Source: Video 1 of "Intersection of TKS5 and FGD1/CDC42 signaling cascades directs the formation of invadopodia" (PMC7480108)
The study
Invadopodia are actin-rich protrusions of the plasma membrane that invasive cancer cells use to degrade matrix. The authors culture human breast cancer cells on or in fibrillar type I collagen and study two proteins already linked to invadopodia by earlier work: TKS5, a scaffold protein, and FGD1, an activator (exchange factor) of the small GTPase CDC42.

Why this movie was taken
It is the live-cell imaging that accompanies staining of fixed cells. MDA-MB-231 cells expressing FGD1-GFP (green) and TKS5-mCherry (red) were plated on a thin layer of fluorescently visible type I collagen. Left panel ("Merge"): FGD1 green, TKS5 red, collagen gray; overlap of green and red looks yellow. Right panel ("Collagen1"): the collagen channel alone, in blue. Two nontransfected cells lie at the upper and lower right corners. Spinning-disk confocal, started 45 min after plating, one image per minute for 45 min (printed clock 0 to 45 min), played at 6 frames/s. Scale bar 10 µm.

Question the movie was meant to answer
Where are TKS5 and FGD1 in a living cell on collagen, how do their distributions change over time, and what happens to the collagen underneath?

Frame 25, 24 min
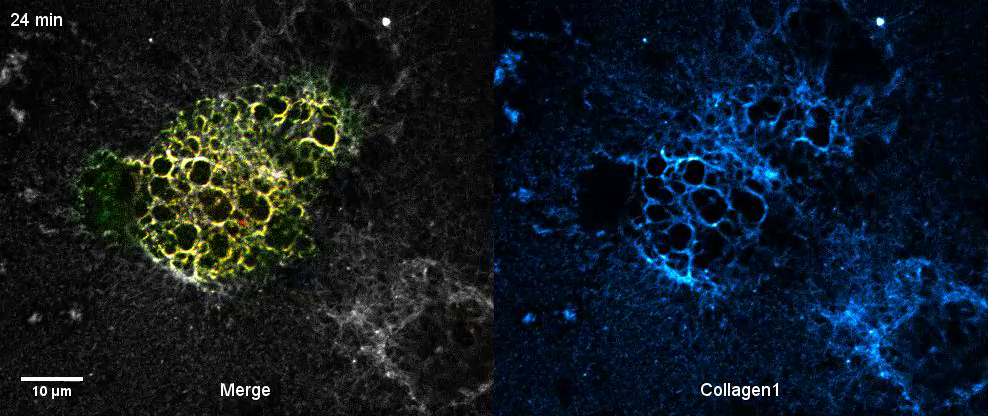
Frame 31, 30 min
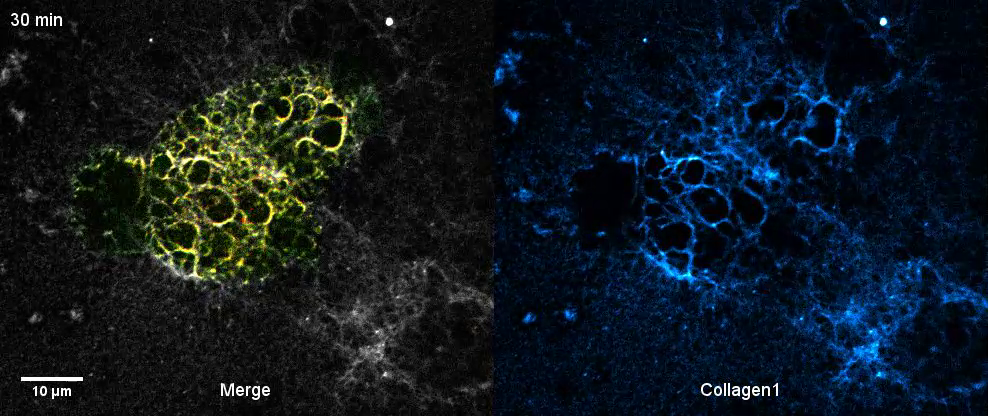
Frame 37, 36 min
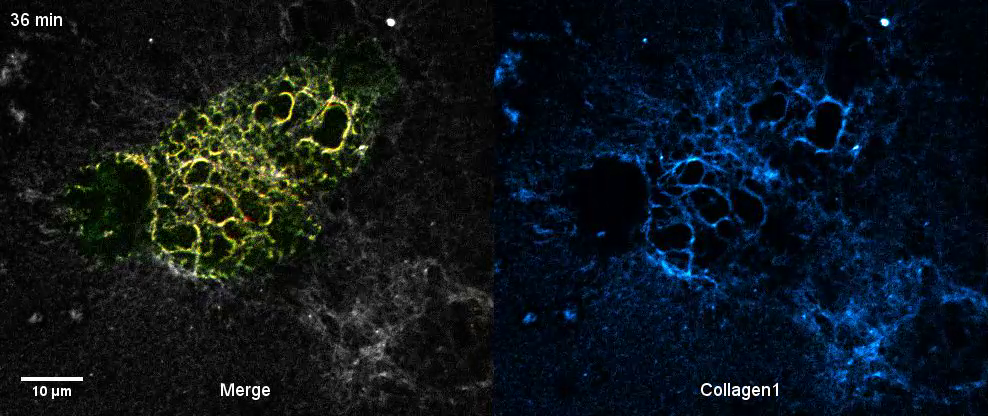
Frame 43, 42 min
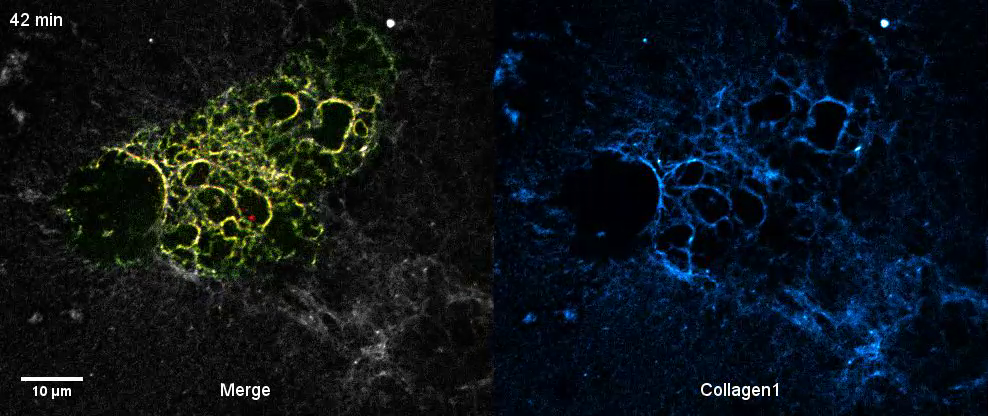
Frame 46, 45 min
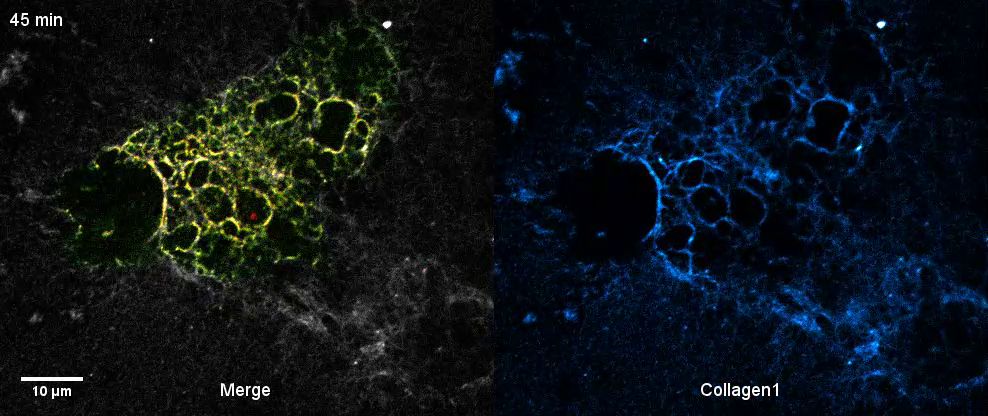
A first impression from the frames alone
Many small contacts become one cell-scale TKS5–FGD1 arc that drives collagen inward under the cell's own body. The frames show ragged collagen ends replaced by one smooth, curved bundle lined by both proteins. It spans much of the lobe's base, far longer than the rims of the small rings that were there. It moves inward, thickens despite overall bleaching, compresses the older openings behind it, and then nearly stops. One continuous front of this size suggests coordination along the whole arc (inference). Actin pushing from the lobe side fits the convex-inward shape, but contraction of the older network could pull the wall the same way. The later halt and slight straightening may mark a balance between push and tension.

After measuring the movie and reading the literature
One long invasive arc moves collagen inward
In one breast cancer cell, a curved band of the invasion proteins TKS5 and FGD1 built up stepwise along collagen at the base of a side lobe, while that collagen gathered into a dense bundle and moved about 2 µm toward the cell's own body before stalling; what moved it was not tested.

What cannot be tested comes first: this movie has no actin, myosin or nuclear signal and no perturbation, and the paper has no second movie. Everything below is 1 arc in 1 cell. That the arc drives the collagen is an inference.

The observation is real. A flat lobe at the cell's left leaves a collagen-poor hole that grows from 36 to 181 µm². Ring walls at its base loosen at about 26-28 min. From 31 min a smooth wall carrying TKS5 and FGD1 forms and moves about 2.3 µm toward the cell body in 10 min, then stalls or slips back. Its collagen grows denser and narrower against bleaching. Drift, focus and saturation do not account for it.

The arc is not one unit from the start. TKS5 is strong in the upper sectors by 32 min, in the middle by 37-38 and in the lower sector only at 45 min. The lower sector went on moving while its TKS5 fell, which argues against the whole arc being the motor, though tracing is least certain there.

I added three tests. TKS5 rises before the wall moves in 6 of 8 sectors, with it in 1 and after it in 1, mostly by 1-2 frames, so the order is suggestive only. Of 81 network points, 0 moved inward before the arc; during the advance 5 of 8 beside the wall did, but only 2 of 72 further in. This speaks against contraction of the whole older network. Yet 8 of 81 moved inward during the stall, so local pulling remains open. Lastly, 5 of 5 older rings hardly grew and 2 of 2 newer ones grew more slowly than the arc.

The push is known for this system. Ferrari et al. (PMC6814785) showed curved TKS5 invadopodia expanding at 0.16 µm/min, needing actin and Arp2/3 but not myosin activity. The source paper cites this model, shows this arc uncommented in Fig. 3D, and shows equally large arcs or rings in fixed cells in Figs. 3B, 4D and 4H. Its authors report lengths up to 20 µm, often segmented.

What remains is the history: stepwise spread from one pole, and collagen moving toward the cell's own body, where the source says 'away from the cell body'. I rate it a new case of a known kind. To decide, image actin and nuclei through such events and compare Arp2/3 with myosin inhibition once the arc has formed.

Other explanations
1. Local pulling by strands behind the wall, perhaps besides pushing (about 20%, raised after). FOR: strands attach to its back; loose ends at 26-28 min suggest tension (inference); late inward motion of 8 of 81 points while the wall has stalled. AGAINST: no inward motion beforehand (0 of 81); smooth wall at 41 min; myosin inhibitors do not slow such structures in PMC6814785. Localised displacement alone cannot separate push from local pull.
2. Nucleus or cytoplasm entering the lobe widens the hole (about 10%, may coexist). FOR: the lobe interior is smooth and dark; fixed cells show arcs close to nuclei (Fig. 3A, 3C, 4D). AGAINST: does not by itself explain the proteins. Untested; no nuclear stain.
3. The whole arc as one coordinated cell-scale unit (about 5%). AGAINST: stepwise order, lower end poor for minutes.
4. Focus, bleaching or scaling (under 3%). AGAINST: checks.
5. Part of the protein signal may be folded membrane: referees were told GFP-CDC42 matched a membrane dye. Not tested for FGD1 here; may add to any of these.

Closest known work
NEAREST: PMC6814785 (Ferrari 2019, opened, passages). Same: laboratory, cell line, collagen assay; bow- and ring-shaped TKS5 invadopodia elongating (0.15 µm/min) and expanding (0.16 µm/min), rupture and recoil, bundling at the cell edge, Arp2/3 pushing, stiffer matrix resists. Differs: no FGD1; in the passages read no arc at a lobe base moving collagen under the cell's own body and stalling.
PMC7480108 (source, opened): same arc in Fig. 3D, similar fixed arcs, not described as an event.
PMC10709148 (opened, passages): invadosomes on bent fibrils, fibrils pushed aside. Differs: about caveolae.
PMC6015082 (opened, passages): digestion ahead of the nucleus; notes pulling and pushing of cells on fibres even on 2D collagen. Differs: no arc event; relevant to rivals 1 and 2.
PMC4377574 (not opened, abstract): invadopodia indent the nucleus.
LEFT AS NEW: the stepwise history and the inward direction of one arc.

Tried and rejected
First radial tracer jumped between walls before 33 min; replaced by a path trace, still uncertain at 26-31 min and in the lower sector, so dragging there is not proven. Hole segmentation leaked, so loss of area in older openings is not measured. Protein offset rejected as proof. Greater width rejected. My first statement that the deeper network stays still was too strong: true for 31-41 min, not for 41-45 min. Closeness of the rate to the published mean is weak support, since other rings in this cell are slower.

